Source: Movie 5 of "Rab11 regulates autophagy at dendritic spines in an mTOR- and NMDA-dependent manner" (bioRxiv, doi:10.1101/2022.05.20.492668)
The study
The authors use cultured rat embryonic hippocampal neurons with mature dendritic spines (21-25 days in vitro) to study autophagy on the receiving side of synapses, and test the roles of the kinase mTOR and of NMDA receptor stimulation.

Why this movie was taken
It belongs to the live autophagy assay. The neuron was transfected the day before with EGFP-LC3 (green; LC3 marks autophagosome membranes, and puncta are counted as a proxy for autophagosomes) and Scarlet-I (magenta; fills the cell body, dendrites and spines). Strong overlap looks white. It was pre-incubated with the mTOR inhibitor INK128 (300 nM) for 15 min, given NMDA (50 µM) for 3 min, then returned to medium with INK128. Single panel; spinning-disc z-stacks (0.6 µm steps) shown as maximum projections, taken every 2 min. The printed clock runs from 6' to 44'; the paper's imaging starts 6 min after NMDA application. Scale bar 20 µm. White arrowheads were added by the authors to mark sites of interest.

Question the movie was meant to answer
Does the distribution of EGFP-LC3 in dendrites and spines change over time after this combined treatment, and if so, when and where?

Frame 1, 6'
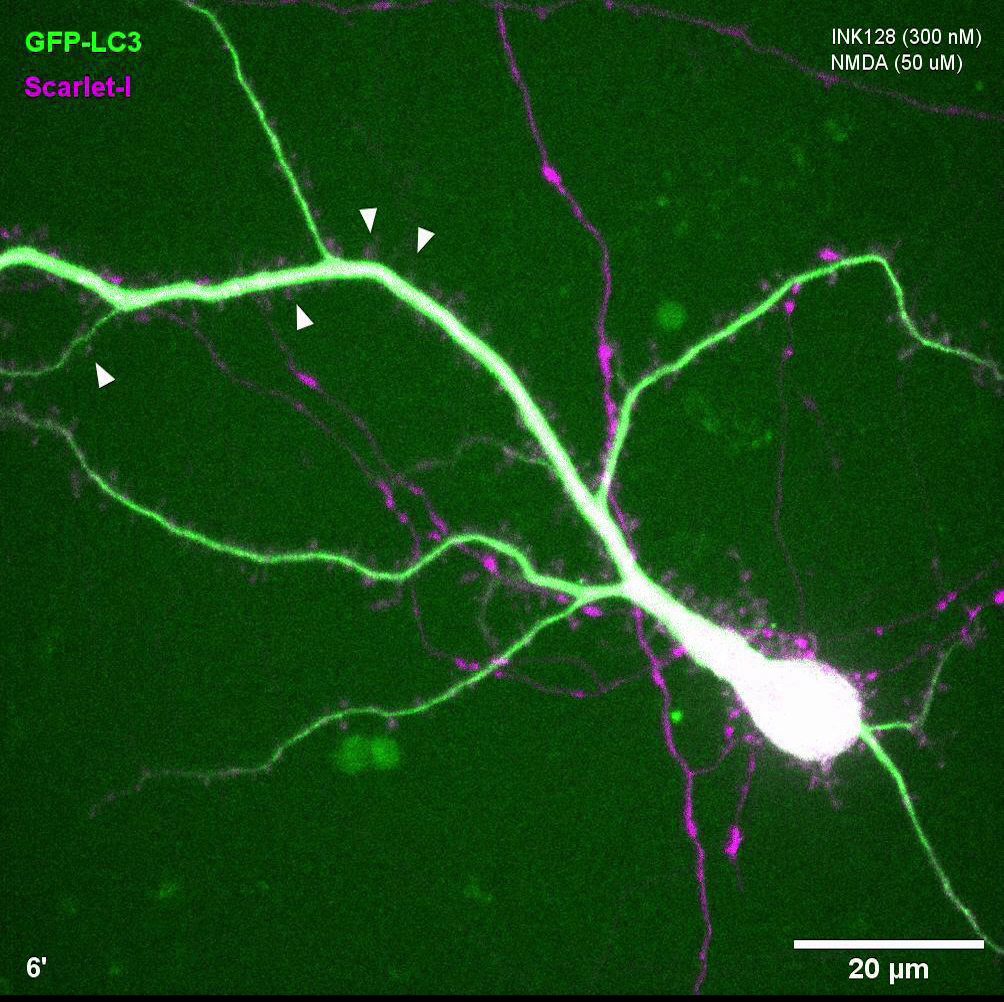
This transfected hippocampal neuron has a cell body, a thick spiny main dendrite and thinner branches, with spines forming the receiving side of excitatory synapses. Thin, beaded processes with Scarlet-I but little visible LC3 are probably axons, from this cell or others. LC3 is normally mostly cytosolic; when autophagy starts, it is lipidated onto growing autophagosome membranes, turning diffuse signal into puncta. Active mTORC1 restrains this by inhibiting the ULK1 initiation complex, a brake INK128 should release. NMDA opens calcium-permeable receptors, and brief exposure is widely used to induce chemical long-term depression. The experiment asks whether the two together redistribute LC3, and whether spines are involved.

Six minutes after NMDA, EGFP-LC3 still looks largely cytosolic: it fills the dendritic shafts smoothly, while the spines show mainly Scarlet-I and little LC3. No distinct LC3 punctum stands out at the four arrowed sites, so visible autophagosome accumulation has probably not begun there. The dendrites are continuous and unbeaded, arguing against gross excitotoxic swelling. Bright shaft signal could hide small puncta, and the saturated cell body cannot be judged. A few LC3-bright spots near the cell body, at least one outside its outline, cannot be assigned to spines. Without a pre-treatment frame, this is a starting reference rather than an untreated baseline.

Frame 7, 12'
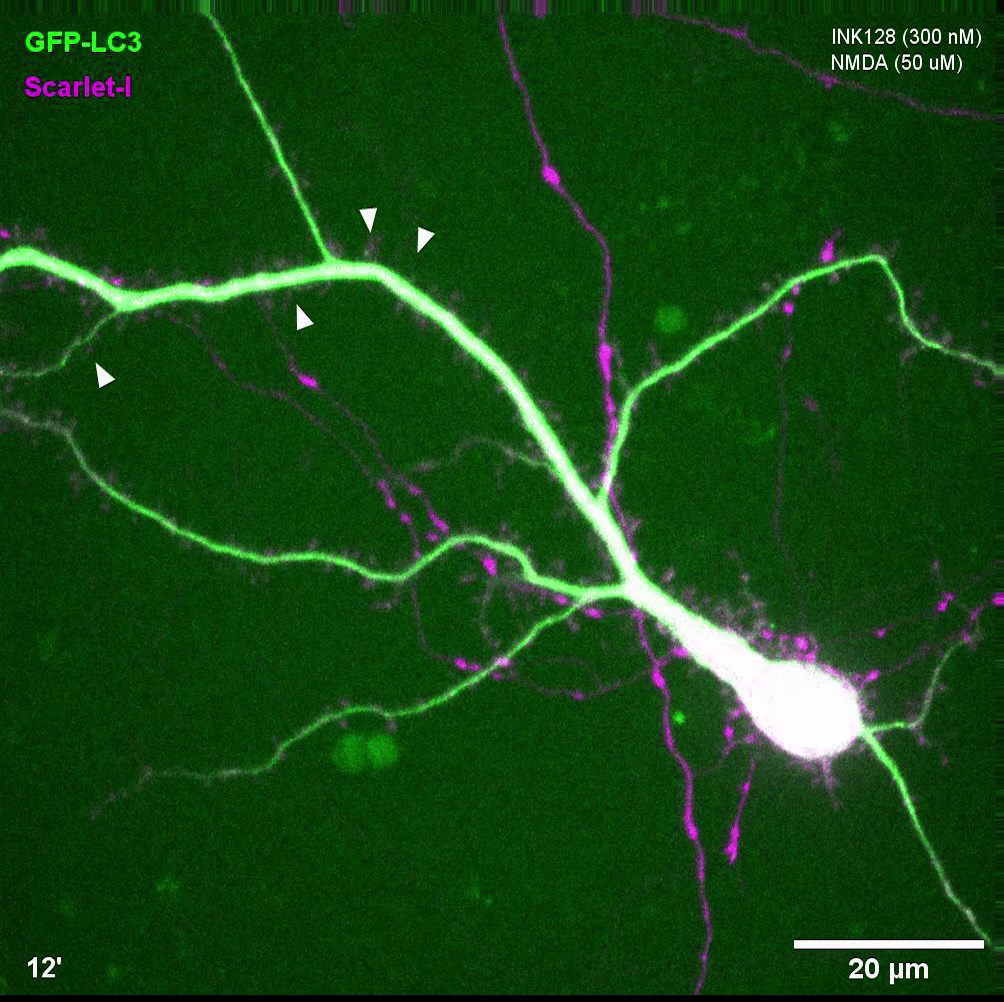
The neuron may already be concentrating LC3 in one marked spine. On the outer side of the main dendrite's bend, the more distal of the two neighbouring arrowed spines gains a faint LC3 spot by 10 minutes that is small and distinct at 12, inside a protrusion filled with Scarlet-I throughout. LC3 rises there while Scarlet-I hardly changes, so this fits LC3 recruited to a forming membrane better than cytoplasm entering the spine. It is weak, and two time points cannot establish an autophagosome. The timing is plausible: in other cultured neurons, dendritic LC3 puncta rise within 15 minutes of chemical LTD (PMC8814153). The other three arrowed sites stay LC3-poor and the shafts smooth.

Not every LC3 spot is a response to follow. One among the protrusions beside the cell body was present at 6 minutes and stays put, and another, at the edge of a side dendrite near its fork, was bright at 6 and fades by 12. Meanwhile a Scarlet-I-filled side process on a thin axon-like fibre near the cell body becomes distinct by 10 minutes, through actin-driven extension or cytoplasm filling an existing process. The dendrites stay unbeaded, so the cell still looks healthy.

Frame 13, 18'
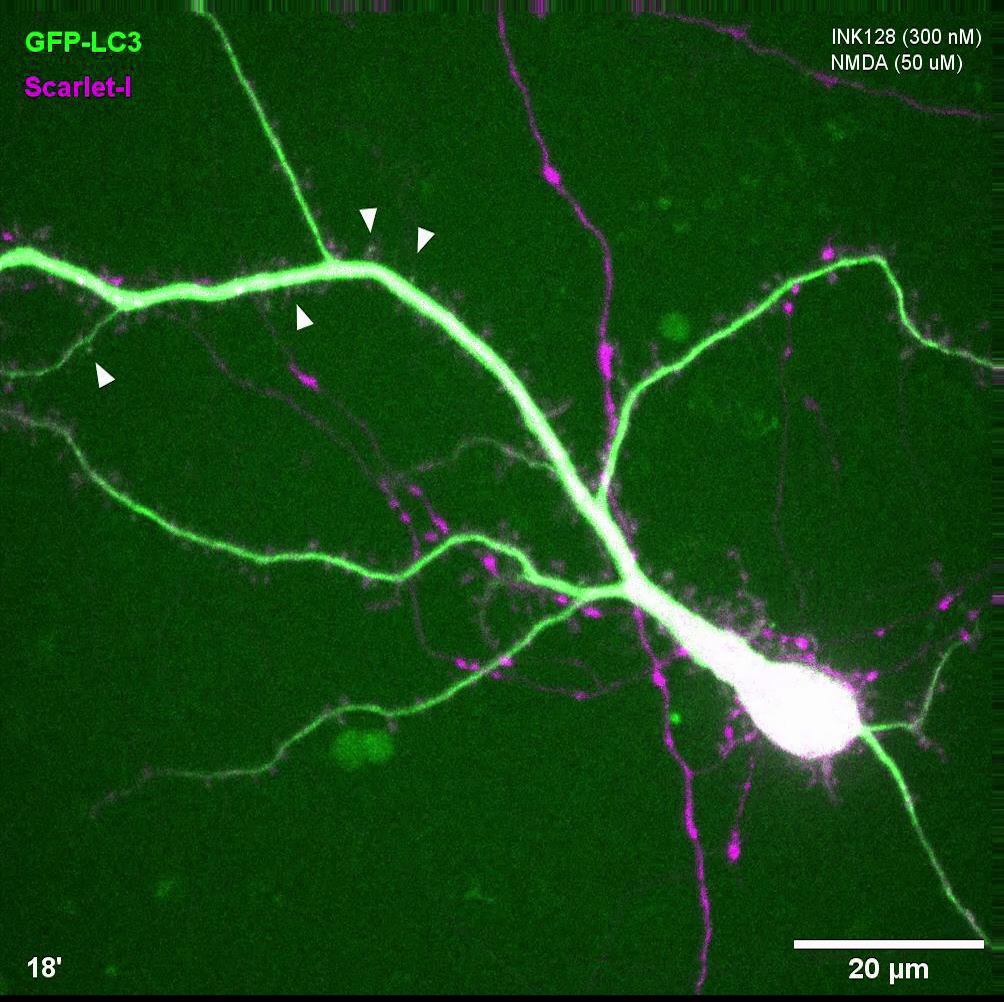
The neuron now concentrates LC3 at two marked spines. In the distal spine of the pair on the outer side of the main dendrite's bend, the spot first seen by 12 minutes persists through 14 and 16 and is brightest at 18, moving only about half a micrometre within the Scarlet-I-filled spine. That persistence favours a forming autophagosome membrane over a passing fluctuation, although Scarlet-I also brightens a little there at 18. At the arrowed site farthest from the cell body, a second LC3-rich spot stands out at 18 minutes in a spine head beside the thin branch that held mainly Scarlet-I before. It is provisional, being clear at one time point only. In the other spine of the pair, LC3 and Scarlet-I brighten together at the dendrite's edge at 16 and 18 minutes, which cytoplasm filling the protrusion could explain. LC3 stays smooth along the shafts, so the response is local rather than cell-wide.

Separately, a bulb-tipped protrusion on the main dendrite, visible at 14 and 16 minutes, stretches by 18 into a filopodium-like rod about 3 µm long, filled with Scarlet-I but with no LC3 spot. Actin assembly probably drives it, so protrusions can remodel without visible LC3 recruitment.

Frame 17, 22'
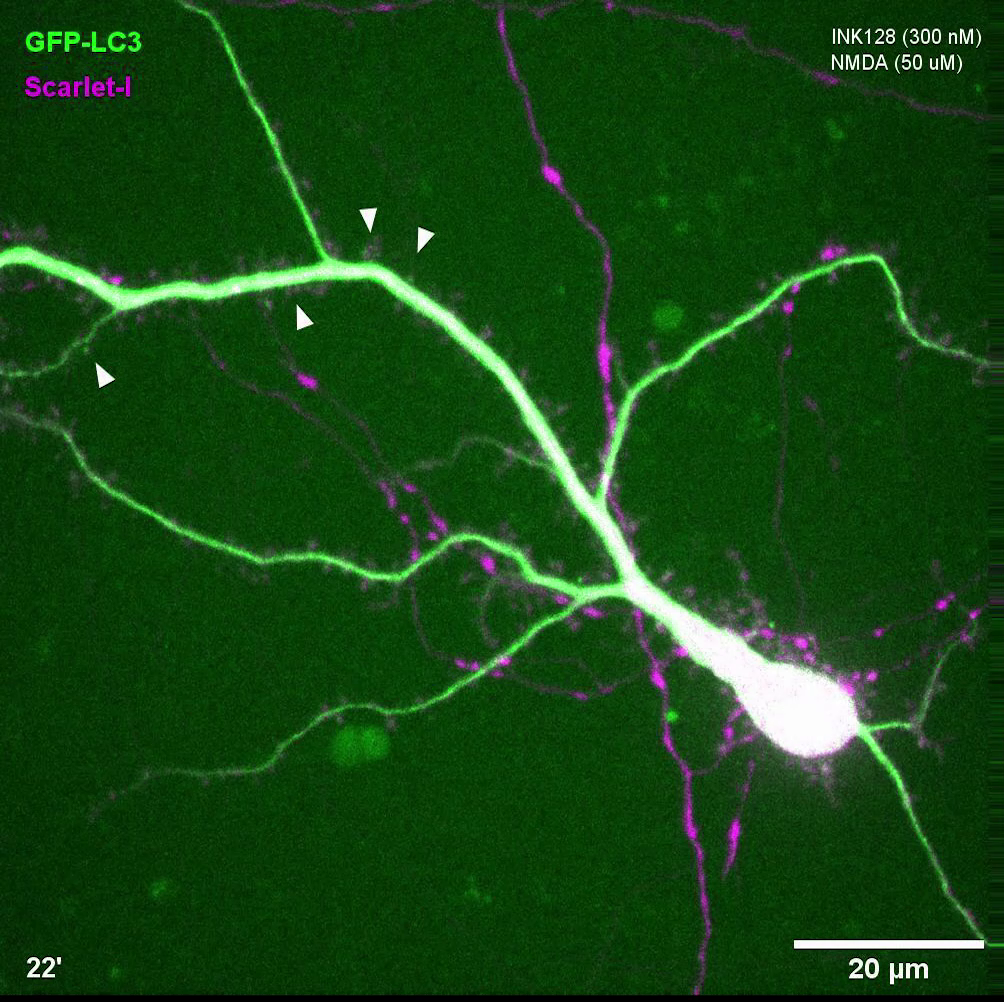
The neuron's LC3 response remains sparse, and one spot weakens as another becomes established. In the distal spine of the pair on the outer side of the main dendrite's bend, the LC3 spot dims and becomes less compact from 18 to 22 minutes, while the Scarlet-I-filled spine remains. At the arrowed site farthest from the cell body, the LC3-rich spot dims at 20 and recovers by 22 in the same spine head. Its return to one place makes a lasting structure, such as a forming autophagosome, somewhat more likely than brief cytosolic filling, though it is still weak. At the edge of the side dendrite near its fork, an LC3 spot brightens at 20 and 22 minutes where one was already seen at 6. It may be a spot moving in and out of focus or a recurrent accumulation, so it cannot be counted as newly formed. The arrowed spine beneath the main dendrite stays LC3-poor and the shafts smooth, so there is no wholesale move from the cytosolic pool into puncta.

Meanwhile, the bulb-ended, axon-like process beside the cell body elongates and tapers into a tip reaching about 1.5 µm farther by 22 minutes, probably through cytoskeletal remodelling. The main dendrite's filopodium-like protrusion shortens, as expected of an exploratory structure, though a focus shift could contribute.

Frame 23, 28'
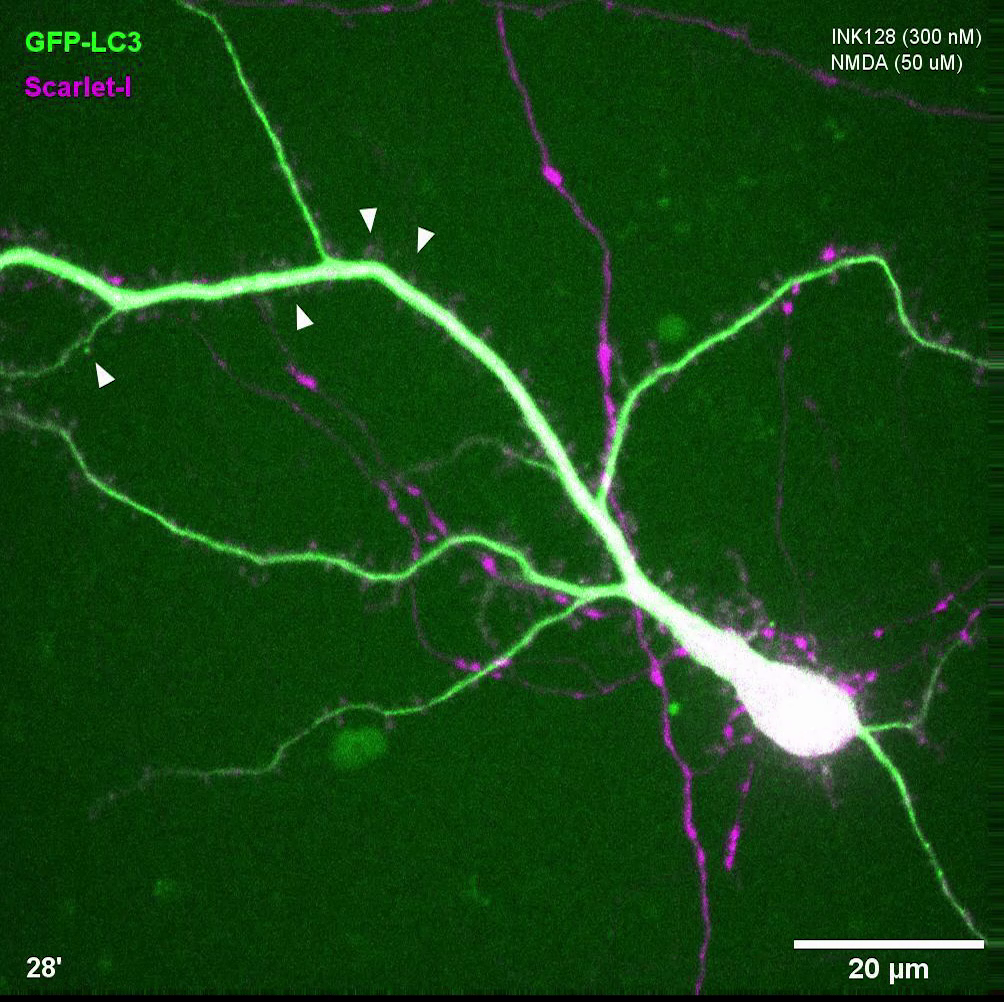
The neuron now concentrates LC3 into a compact punctum at the arrowed site farthest from the cell body. The spot strengthens from 24 minutes and by 26 is small, sharp and set off from the shaft, within a spine head that Scarlet-I had outlined from the start. Scarlet-I there hardly changes while LC3 nearly doubles between 22 and 28 minutes, so LC3 is probably recruited to a forming autophagosome rather than carried in with cytoplasm, though a small LC3 aggregate remains possible. In contrast, the distal spine of the pair on the outer side of the bend loses its compact LC3 spot by 26 minutes but keeps its Scarlet-I. That structure may have dispersed, left the spine or moved out of focus. Marked spines therefore differ in how long they hold LC3, although the whole cell received both treatments.

Elsewhere, the spot near the side dendrite's fork weakens after 24 minutes but is still faintly present at 28. Another LC3 spot becomes distinct by 26 in a small protrusion between the main dendrite and its ascending branch near the cell body, and remains a weak candidate. The axon-like process beside the cell body sprouts sideways at 24, draws back into a fan-shaped end at 26 and is elongated again by 28, as a motile growth cone would.

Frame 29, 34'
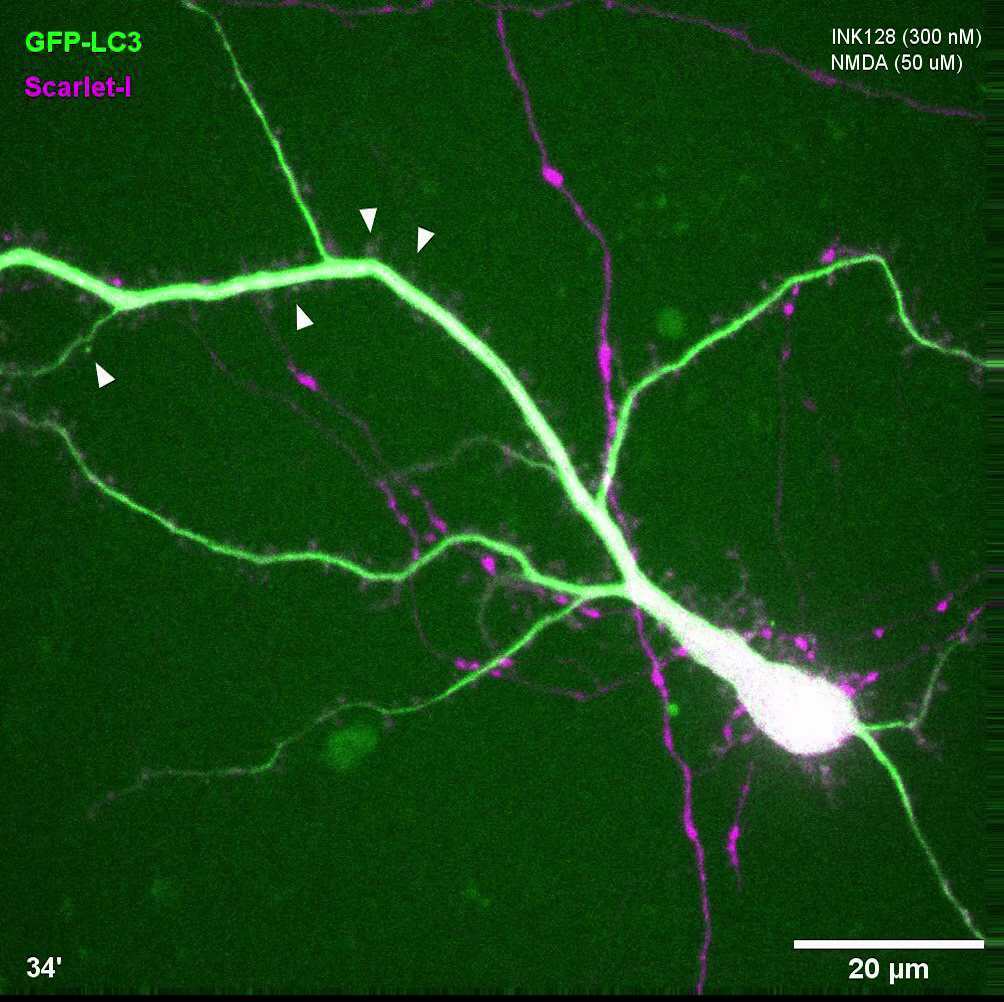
The neuron keeps its LC3-rich punctum at the arrowed site farthest from the cell body. At 34 minutes the spot is still compact and in the same spine head, though no brighter than at 28. A structure held there this long fits an autophagosome, or a membrane still forming one, retained in the spine rather than hauled along the shaft by microtubule motors. A stable LC3 aggregate would look similar, and LC3 alone cannot show whether the membrane has closed or is degrading cargo. Beneath the main dendrite, the arrowed site shows the first trace of an LC3 spot at 34 minutes, too weak to call. The pair on the outer side of the bend shows no compact punctum, while the unmarked spot between the main dendrite and its ascending branch is still faintly visible. The shafts stay smooth, so the response has not become cell-wide.

Beside the cell body, the swollen end of the axon-like process becomes more compact by 32 minutes and pushes about 1 µm forward by 34. The fine filament ahead of it was already visible at 6 minutes, so this is Scarlet-I-filled cytoplasm moving along an existing process rather than a new tip. It shows no visible LC3 recruitment. The dendrites remain unbeaded.

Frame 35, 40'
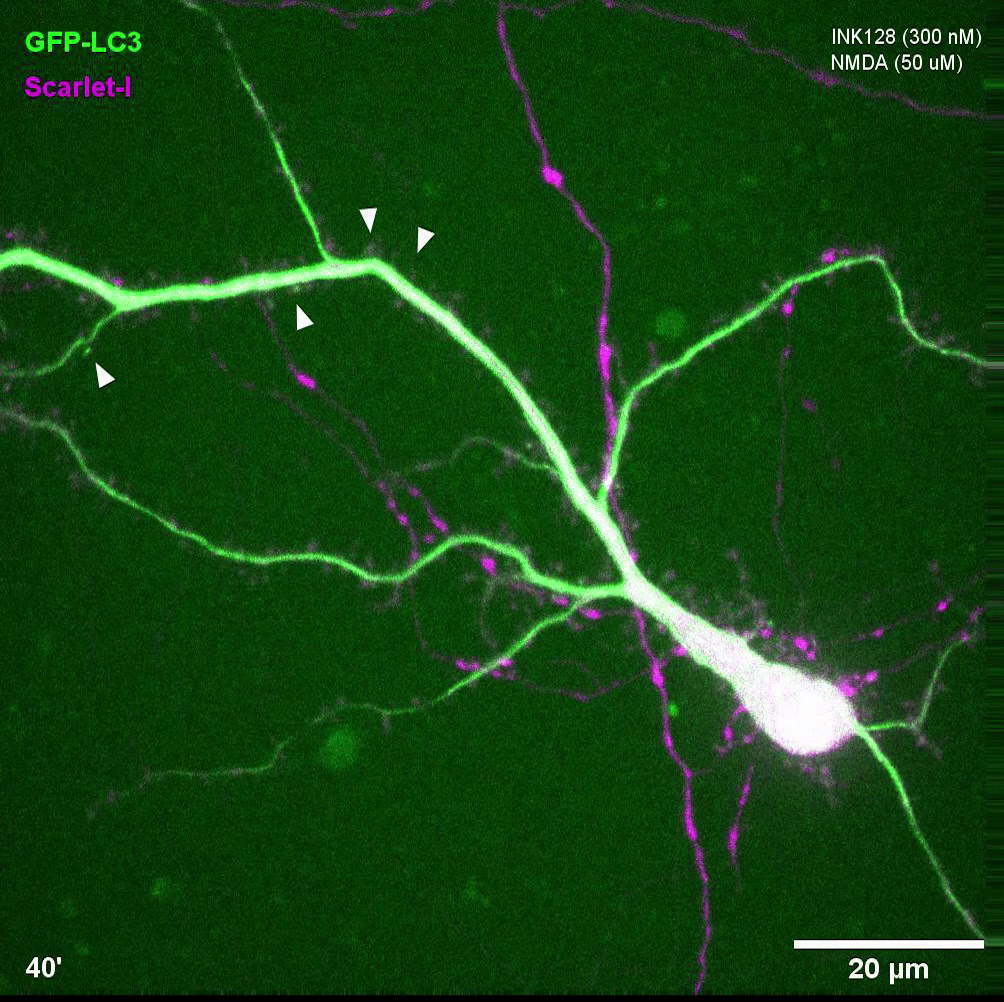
The neuron extends its LC3 response to further spines. Beneath the main dendrite, the trace seen at 34 minutes becomes a small LC3-rich spot by 36 and remains at 38 and 40, at the shaft's edge in a spine that previously showed mainly Scarlet-I. An unmarked spine beside the small side branch nearer the cell body gains a distinct LC3 spot by 36 and also keeps it to 40; Scarlet-I shows this spine head was there from the start. LC3 is probably being recruited to forming membranes at both, though Scarlet-I also rises somewhat beneath the main dendrite, so cytosolic filling or small LC3 aggregates remain possible. If these are autophagosomes, sites in one neuron start at different times, as expected if each initiates autophagy independently. The pair on the outer side of the bend still lacks a compact punctum, and the faint spot between the main dendrite and its ascending branch is gone by 40.

The older punctum beside the thin branch persists in its spine head, with no net movement and no sign of transport along the shaft. LC3 dims in stretches of some thin branches, but Scarlet-I dims there too, so those stretches are probably leaving the imaged depth and do not show that the cytosolic LC3 pool is being used up.

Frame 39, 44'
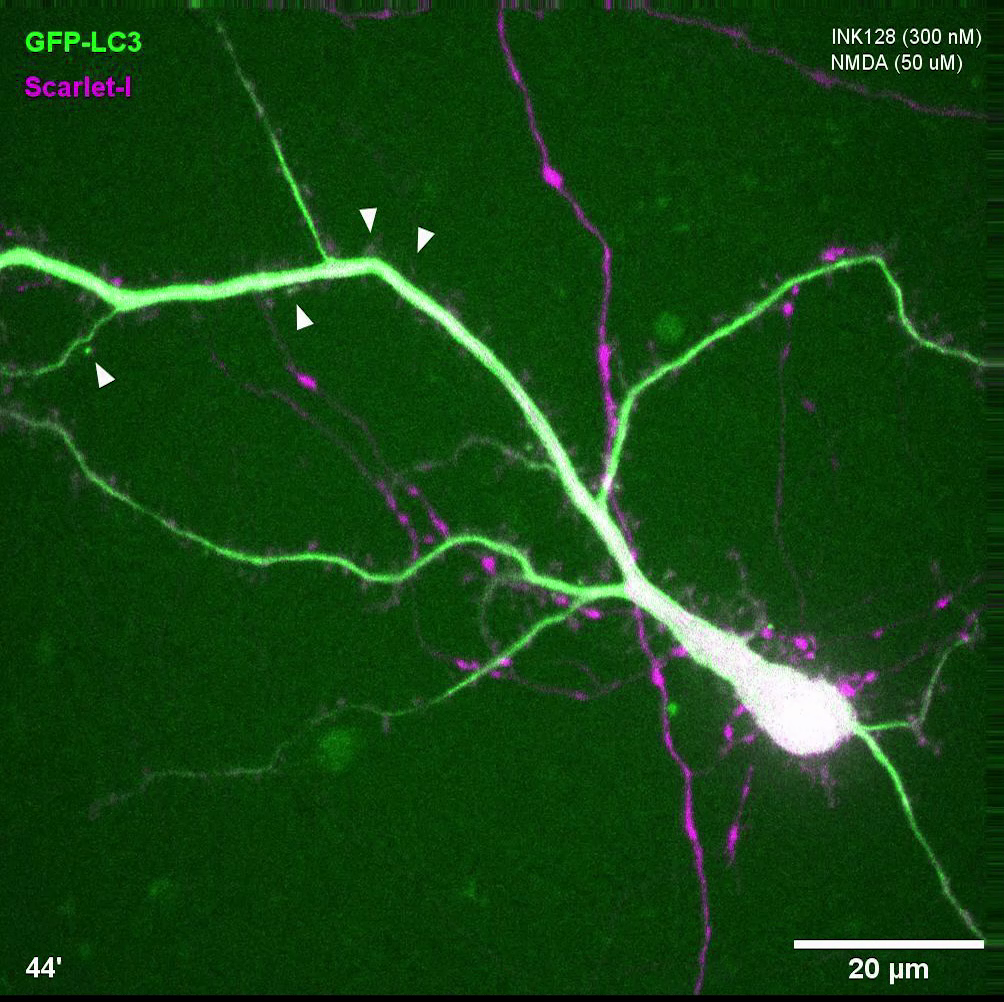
The neuron still holds LC3 in a sharp, round punctum at the arrowed site farthest from the cell body, and has added to it: the spot at 42 and 44 minutes is about half again as bright as at 28 to 34. LC3 in the neighbouring shaft rises by about a third as well, so part of this may be focus or a larger local LC3 pool. Compact since 26 minutes and fixed in one spine head, it best fits an autophagosome, or one still forming, retained in the spine, although an LC3 aggregate cannot be excluded.

Beneath the main dendrite, the second spot is sharpest at 42 minutes, then lies just under 1 µm along the dendrite's edge at 44, where the Scarlet-I-filled protrusion has also shifted, so it probably moves with its spine. The spot in the spine beside the small side branch persists, now visible for about eight minutes. The two arrowed spines on the outer side of the bend show no compact punctum at the end.

The shafts stay smooth and unbeaded. In this cell the visible response is sparse, local and staggered between sites. Without single-treatment controls here, neither mTOR inhibition nor NMDA can be named as its cause, and LC3 alone does not report completed degradation.

